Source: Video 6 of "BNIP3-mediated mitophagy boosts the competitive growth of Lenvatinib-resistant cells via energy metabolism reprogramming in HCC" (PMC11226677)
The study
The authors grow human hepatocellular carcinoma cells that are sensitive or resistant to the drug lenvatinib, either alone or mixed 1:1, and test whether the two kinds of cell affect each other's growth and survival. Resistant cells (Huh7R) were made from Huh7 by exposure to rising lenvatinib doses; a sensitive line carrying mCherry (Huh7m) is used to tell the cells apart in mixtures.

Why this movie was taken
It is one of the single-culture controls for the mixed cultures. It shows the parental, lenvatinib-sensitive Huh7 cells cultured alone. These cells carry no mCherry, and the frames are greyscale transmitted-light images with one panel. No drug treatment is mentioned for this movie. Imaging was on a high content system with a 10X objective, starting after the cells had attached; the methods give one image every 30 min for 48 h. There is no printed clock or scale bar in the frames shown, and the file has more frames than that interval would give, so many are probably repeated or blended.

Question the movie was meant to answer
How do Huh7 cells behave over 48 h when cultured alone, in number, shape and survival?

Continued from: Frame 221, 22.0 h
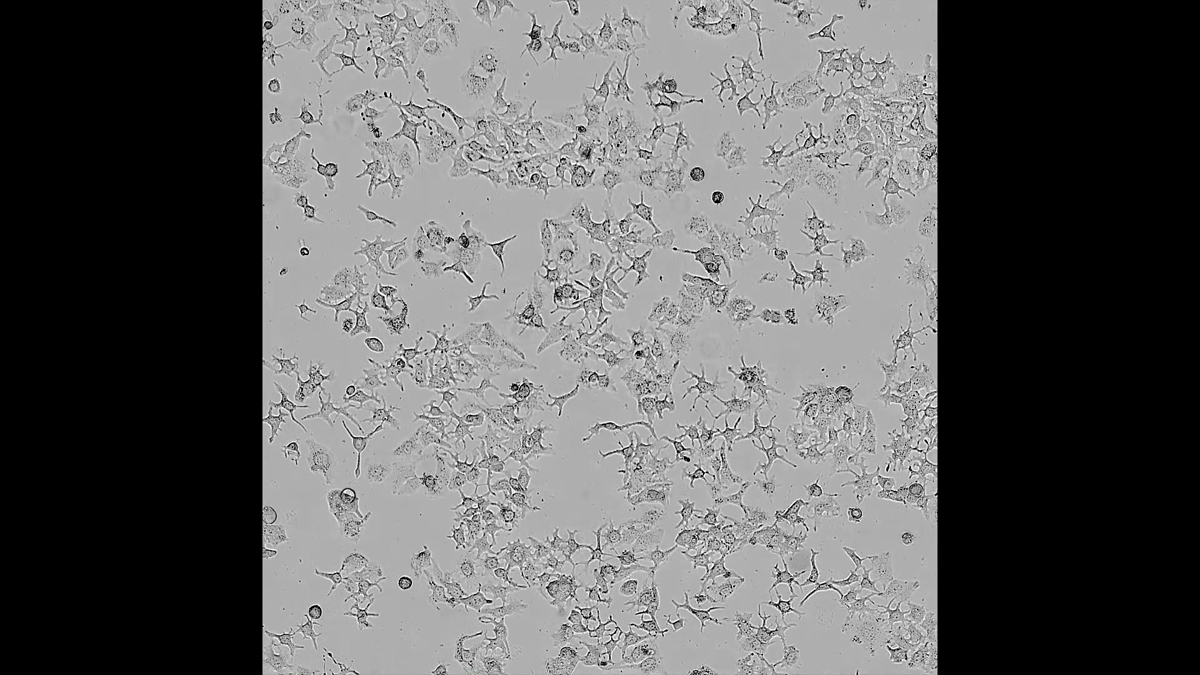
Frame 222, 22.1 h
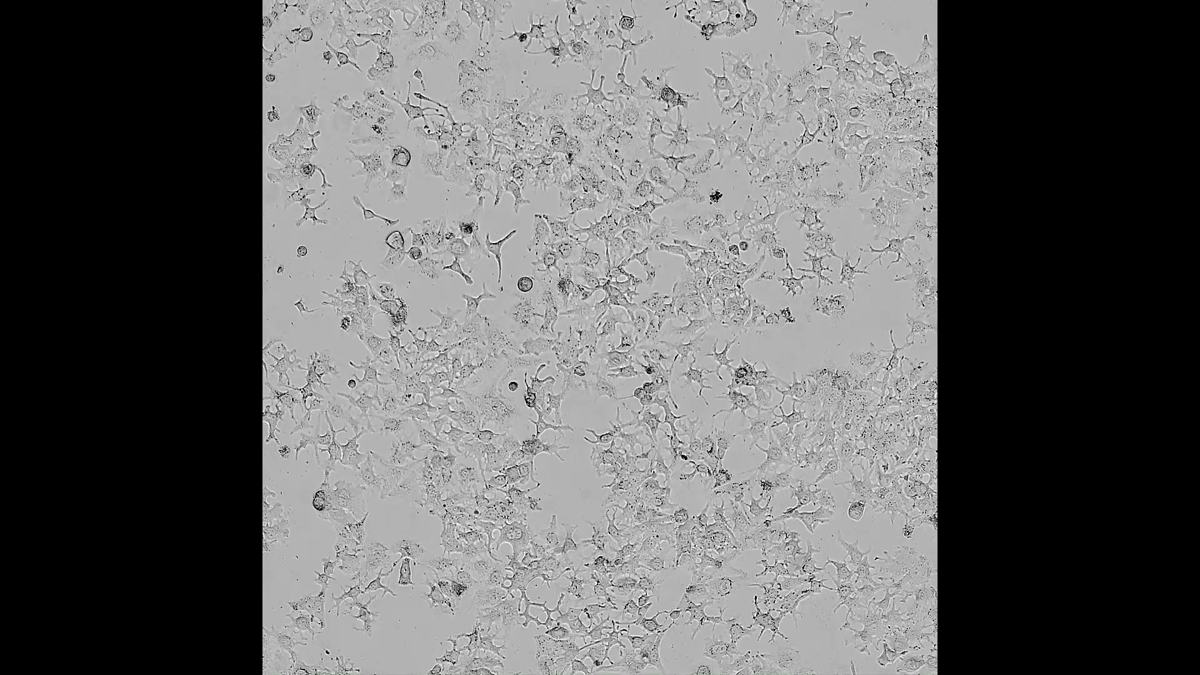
The Huh7 population is now denser, flatter and more continuous, but this cannot be half an hour of growth, the nominal interval between successive images. Almost every cell has changed shape or neighbours, while a three-armed cell left of the centre, a bipolar cell and a small round cell near the left margin remain almost in place. The field is therefore the same, and the change equals what the cells elsewhere in the movie accumulate over roughly 10–20 h. The resistant-cell control shows the same step at the same point, so it is a break in imaging, not a response of these cells, and rates and most single-cell fates cannot be read across it.

The net outcome is still informative. Islands have broadened and partly merged, narrowing the free strip below the upper island and shrinking the lower central gap by about a third, probably through division plus lamellipodial spreading of daughters. Many cells are pale, granular and broad, although long-armed stars persist at open edges, where fewer neighbours may stabilise contacts.

Cell loss also continues: one of the two lone balls right of the upper centre is now a ragged, dark clump, probably apoptotic, and the other is gone, by detachment or spreading. New balls and a close pair suggest continued cycling. The lower central gap remains open, so the culture is not confluent.

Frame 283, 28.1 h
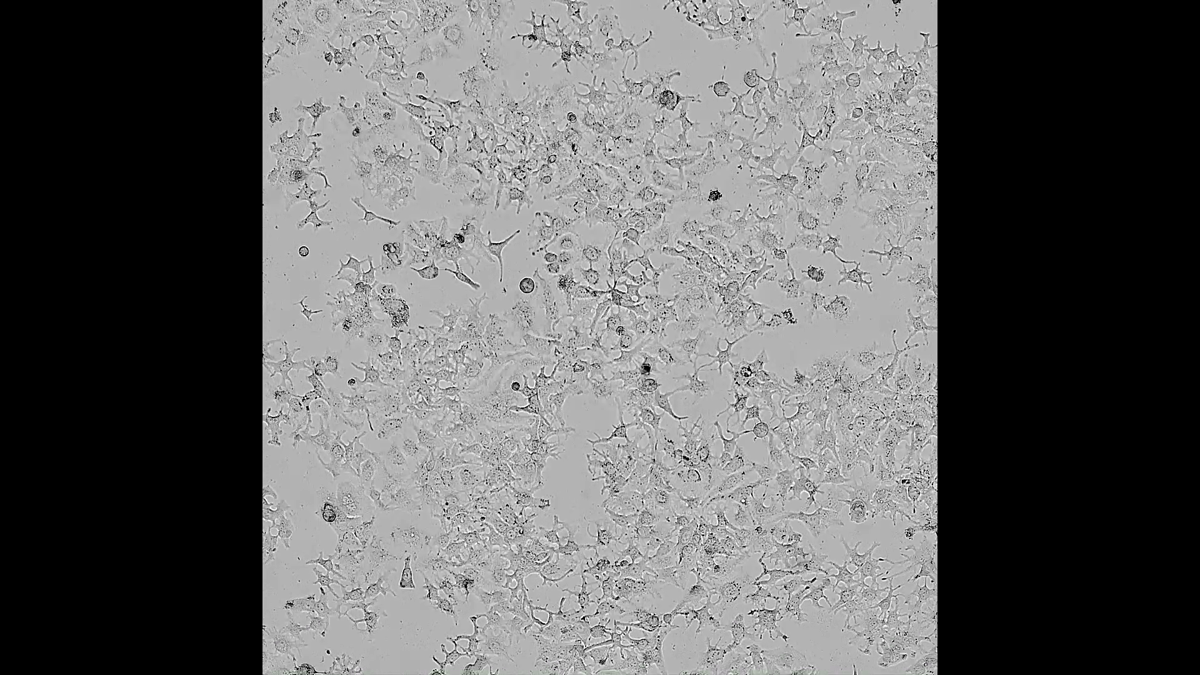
The Huh7 cells are still dividing, and their daughters are filling in the islands more than they are closing the open substrate. In the upper island, a dark ball at 26.1 h is a close pair at 27.1 h and has blended into its neighbours by 28.1 h, consistent with cleavage and quick integrin re-adhesion. Another pair appears just left of centre at 26.1 h and is still compact at 28.1 h.

A clear-rimmed, swollen cell left of the upper island flattens by 24.0 h and is spread and spiky by 25.1 h, so a clear rim need not mean membrane failure. A similar cell just below it takes another course: it first turns angular, then condenses into a cluster of vesicles by 28.1 h, probably apoptosis.

The three-armed cell, the bipolar cell and the lone ball beside them barely change over six hours. Quiescence, arrest or loss of viability could explain this. The lower central gap narrows only slightly.

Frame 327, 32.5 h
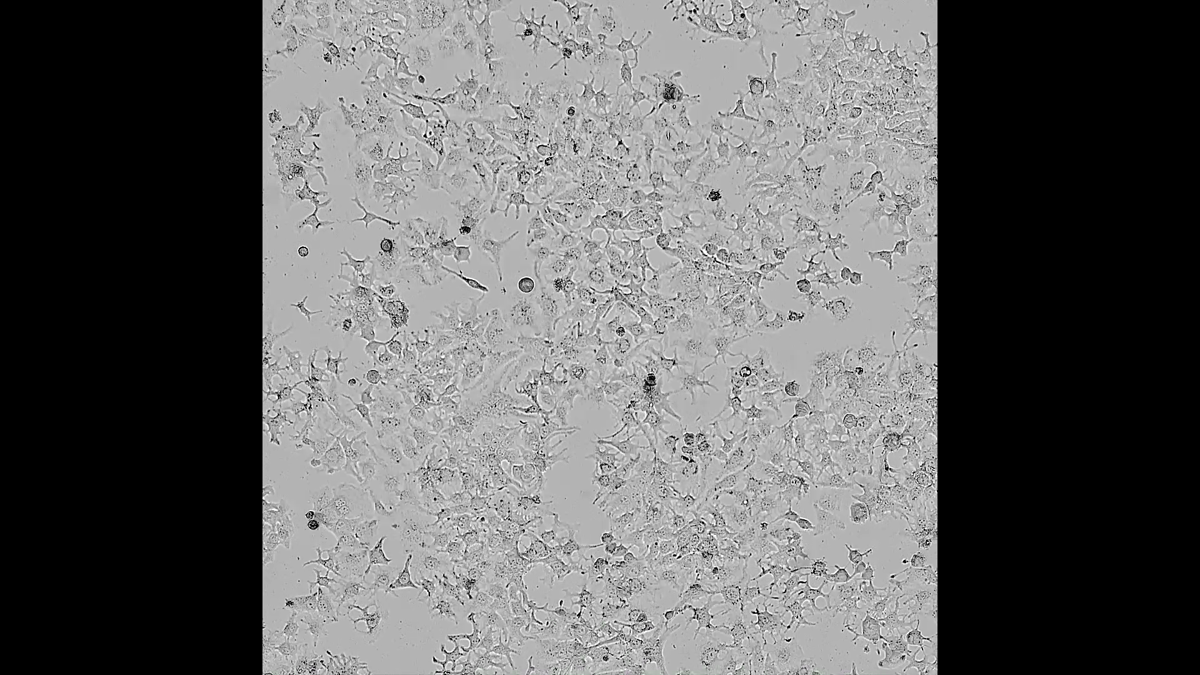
The Huh7 cells keep dividing inside crowded islands while neighbours die, so density rises without closing the open substrate. Right of the central gap, a ball at 28.1 h gives way to two pale, adjoining cells by 28.5 h that are fully spread by 29 h, fitting cytokinesis followed by quick integrin re-attachment. Below it, another cell contracts at 30.0 h, is a ball at 30.5 h and an adjoining pair at 31.0 h, and flattens by 31.5 h; fresh balls and pairs appear across the right half at 32.5 h. Contact with neighbours is evidently not yet stopping the cycle.

Death is clearest at the gap's upper edge: a round cell beside an older dark body breaks into dark beads by 29.6 h and is mostly reduced to a compact remnant by 32.5 h, probably apoptosis with debris shed or engulfed. At lower left, a large sphere shrinks into two unequal dark bodies, which suits fragmentation better than division.

A ball right of the upper centre flattens around 31.8 h, but the lone ball left of centre remains unchanged, so arrest or loss of viability grows likelier there.

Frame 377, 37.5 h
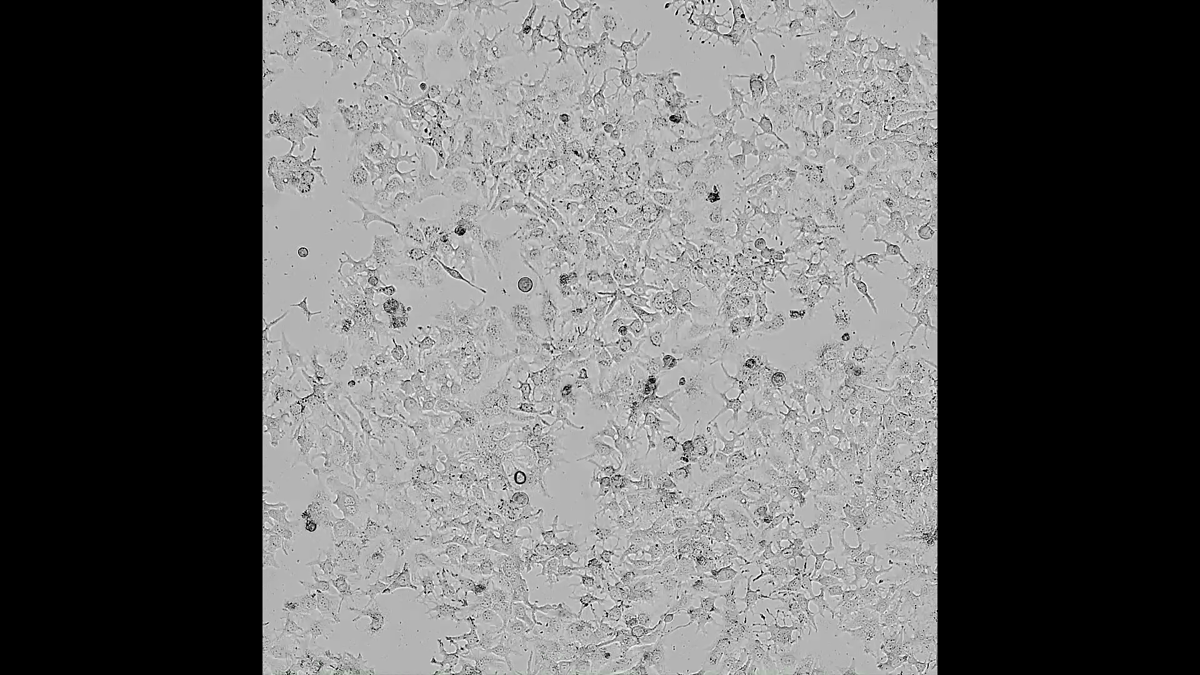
The Huh7 cells are still dividing, but spreading and crowding now make the islands flatter and more continuous, with fewer dark stars at lower right. In the left-margin island a ball at 35.0–35.8 h becomes a close pair by 36.7 h, probably a division. The three-armed cell broadens and pales, and the bipolar cell nearby flattens slightly, so I leaned too far toward arrest or death for them; the lone balls remain unchanged.

Death continues. Beside the open area at the right, a broad mottled cell collapses to a dark, spiky body by 35.0 h and is granular debris by 37.5 h, probably apoptosis. A dark sphere left of centre gains a heavy, clear rim from 34.2 h and is gone by 37.5 h, fitting swelling or loosened adhesion, then detachment. A similar ring appears beside the lower gap and could be a drifting ghost or a local bleb.

The dark balls right of that gap merge into one granular mass, perhaps clumped or engulfed remnants. The gap itself barely closes.

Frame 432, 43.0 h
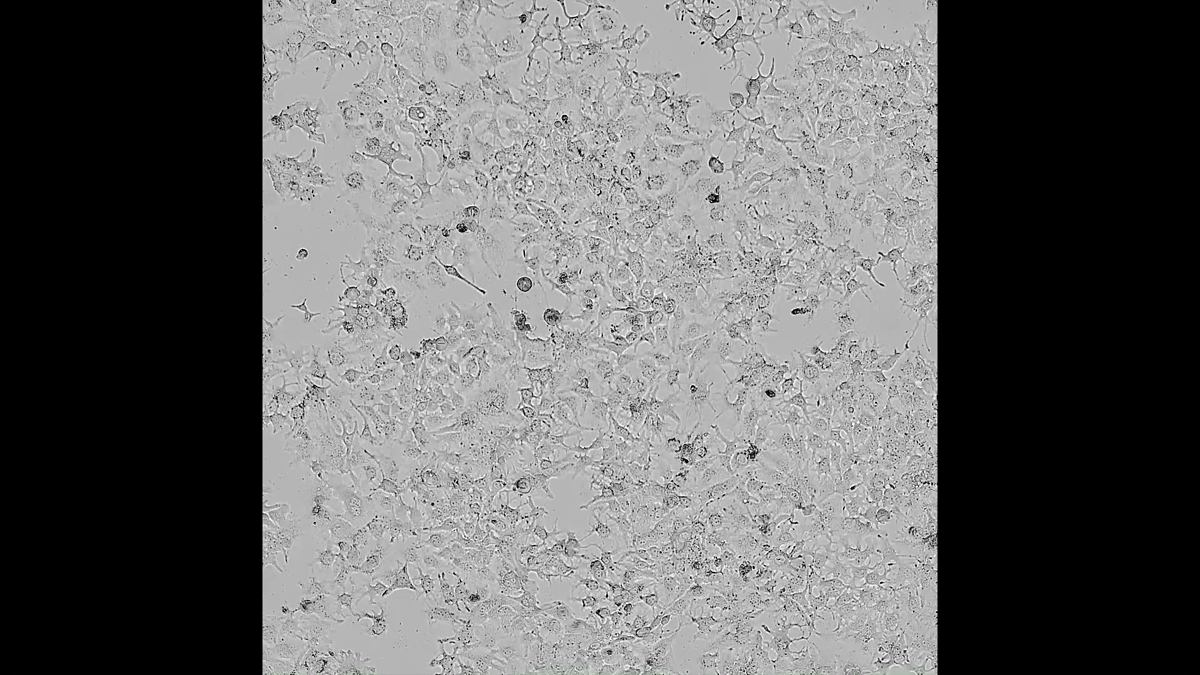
The Huh7 cells are finally closing part of the lower central gap: cells along its upper end spread across the strip by about 41 h, and the opening is clearly shorter by 43.0 h, with less than half of its free area at 37.5 h. Lamellipodial spreading probably does most of this, with daughters adding cells behind the edge, while the remaining borders advance little.

Two broad, granular neighbours just below the unchanged lone ball left of centre stay flat to 41.2 h, become dark and spiky by 42.1 h, and compact by 43.0 h. The lumpy one suggests apoptosis; its rounder neighbour could instead be entering mitosis. They may be sisters acting in near synchrony, but their lineage is unknown.

Near the right-hand opening, a curved cell at 40.3 h gives way to a dark sphere by 41.2 h, and small spiky cells occupy its place by 41.5 h, fitting quick division, though no pair was caught. The long dark remnant right of the central gap shrinks at 42.1 h and disappears, probably shed or engulfed. The clear ring beside the gap gives way to a small, granular round body at 38.0–38.5 h that is gone by 39.0 h, so it was probably a loosely attached or dead cell that detached.

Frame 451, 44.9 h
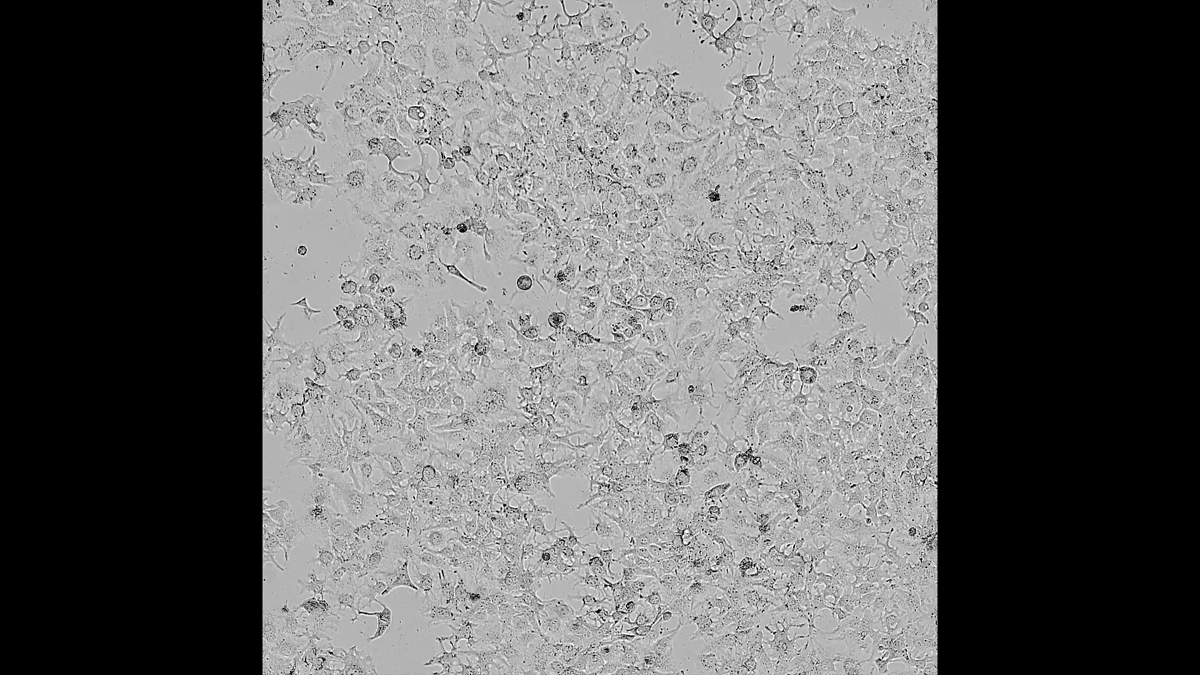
The Huh7 layer is mostly turning over and reshaping, with only a slow, small advance into the lower gap. The lumpy cell below the lone ball, which I suggested was apoptotic, lightens from 43.6 h and is granular and flatter by 44.9 h. Temporary contraction or mitosis followed by integrin re-adhesion now fits better. Its rounder neighbour stays round without a visible division.

Fresh rounding continues. A spiky cell on the lower edge of the right-hand opening becomes a large sphere by 44.6 h, and another ball appears below the central dark cluster; both may be entering mitosis, but neither has divided.

Death is likelier in the dark clump to the right of that cluster, which becomes a knot of clear-rimmed bodies by 44.6 h, probably membrane blebs. A clear vesicle in the lower island expands by 44.3 h, then shrinks, so it is more likely a transient vacuole or bleb than irreversible lysis.

Near the lower-left margin, a spiky cell becomes a smooth-edged crescent by 44.3 h, probably through actomyosin tension between remaining adhesions.

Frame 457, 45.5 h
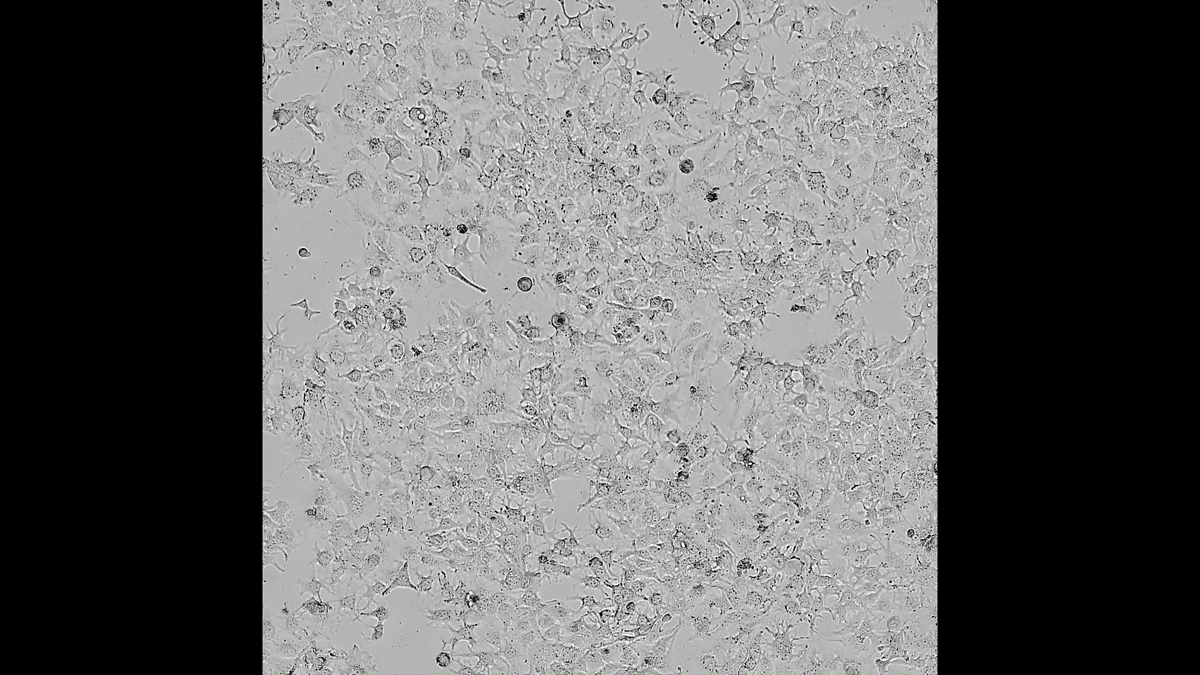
The Huh7 cells keep cycling and remodelling, and none of the open areas has visibly closed. The large sphere on the lower edge of the right-hand opening stays round to 45.4 h, then gives way by 45.5 h to angular, spiky cell bodies along the same border. A round phase of about an hour followed by re-adhesion fits mitosis, but no pair was caught, so re-spreading without division or detachment remains possible.

New rounding replaces it: a flat, granular cell in the upper island becomes a dark sphere by 45.5 h, as does a body among the stars near the lower margin. Both are probable mitotic entries without visible cleavage yet.

The lower-left crescent shortens into two adjoining lobes by 45.0 h, so its taut edge was short-lived; adhesion release and recoil, or cleavage, could explain this. The clear-rimmed knot right of the central cluster becomes a mottled clump, supporting apoptotic breakdown. The ball below that cluster is now a smaller dark body, so mitosis looks less likely there. The lone ball is unchanged.

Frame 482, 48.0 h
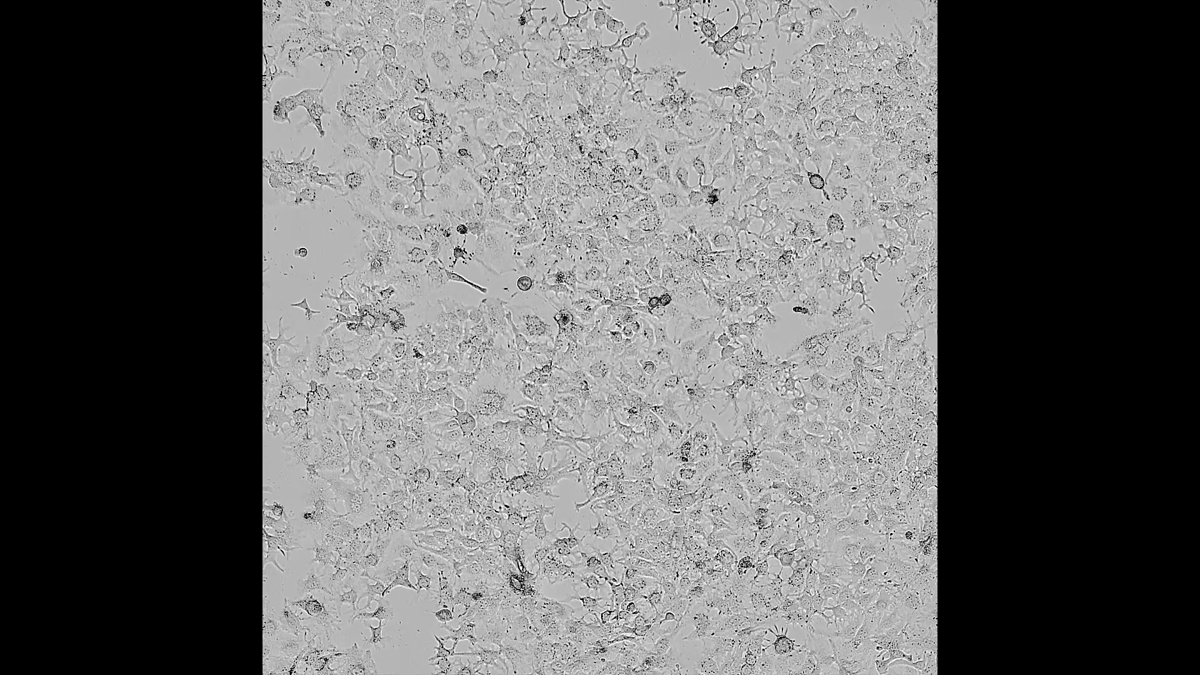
The Huh7 cells are still dividing at the end of the movie, which bears out the mitotic entry I suggested in the upper island. That dark sphere is a close pair by 46.3 h and has flattened out of view by 46.7 h. A granular neighbour rounds by 46.3 h, is a small pair by 46.7 h and is spreading by 47.2 h, so cleavage and integrin re-adhesion take about an hour even under crowding. The ball near the lower margin gives way to star cells, which fits division, though no pair was caught.

Contraction and loss continue. Beside the bipolar cell left of the centre, a flat cell turns granular at 46.5 h and is a dark, spiky body by 47.2 h that stays so to the end, probably dying. An older pale pair near the centre becomes darker and compact, possibly dying too. By the lower gap, a cell gathers into a streaked knot, probably pulling on anchored neighbours.

A smooth lamella replaces the spiky lower edge of the right-hand opening by 46.7 h, but open substrate remains. Over 48 h, untreated Huh7 cells therefore grew to a dense, patchy layer despite scattered death.

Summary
Huh7 cells build a layer by gripping the substrate, spreading, rounding to divide and re-attaching as daughters, while contraction and death remove or reshape others. At 0 h they were sparse, often star-shaped or round. Many flattened by about 1–3 h, probably through actin-driven lamellipodia and new integrin adhesions. Divisions were already visible from about 3.5 h and became frequent by 15–21 h: flat and star-shaped cells rounded, formed pairs and spread again, often within one to two hours. Meanwhile edges extended and retracted, leaving long-armed stars. The area under cells stayed near half of the field until about 10 h, as spreading was offset by contraction, rounding and loss, then rose to about two thirds by 22 h. A break in imaging near 22 h, shared with the resistant-cell control, omits roughly 10–20 h of change, so later nominal times and rates are uncertain. By 37.5 h, broad, pale, granular cells joined most islands. Division continued inside crowded areas to about 46–47 h, while scattered cells blebbed, fragmented or vanished. The lower central gap narrowed mainly across the break and again from about 38 h, was bridged at its upper end near 41 h, and stayed partly open in a patchy layer.

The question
The movie answers the question partly. Huh7 cells alone increase clearly in cover, from about half of the field to over 90% (thin halos included), and visibly in number. Pairs at 3.5, 6.5, 9.5, 15.1, 16.8, 19.9 and 46.3 h support division as a cause. Shape shifts from separate stars, discs and balls toward a flatter, near-continuous layer, with stars persisting at open edges. Most of the population survives, but probable deaths occur throughout, including blebbing near 1 h, fragmentation at 29.6 h and collapse at 35.0 h. Rounding alone does not mean death here: two of three large cells that rounded abruptly at 12.5 h gave way to small daughters-like cells. Without counts, a death marker or reliable timing across 22 h, it gives no division or death rate. It also cannot show how resistant neighbours change this behaviour.

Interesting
1. An oversized cell rounded near 16.4 h, stayed undivided, then became a lobed, attached mass by 19.3 h. This could be mitotic slippage or failed cytokinesis producing a polyploid cell. Confidence is low; H2B and FUCCI imaging with DNA-content measurement would test it.

2. A small cell near the left margin, spindle-shaped at 0 h and three-armed later, stays in place, isolated and apparently undivided to 48.0 h while islands thicken. Isolated cells may lack neighbour-derived signals, or this one may be arrested or a cell fragment. Its persistence is clear, although the break prevents continuous tracking; the cause is a guess. Track division against local density, add conditioned medium and stain for nuclei, EdU and senescence markers. The unchanged lone balls need a viability dye.

3. Islands densify before most gaps close. Cell–cell cohesion or tension may hold daughters together, or the bare substrate may adhere poorly. I am fairly confident of the pattern, not the cause. Compare E-cadherin blockade, ROCK inhibition and uniform collagen coating.

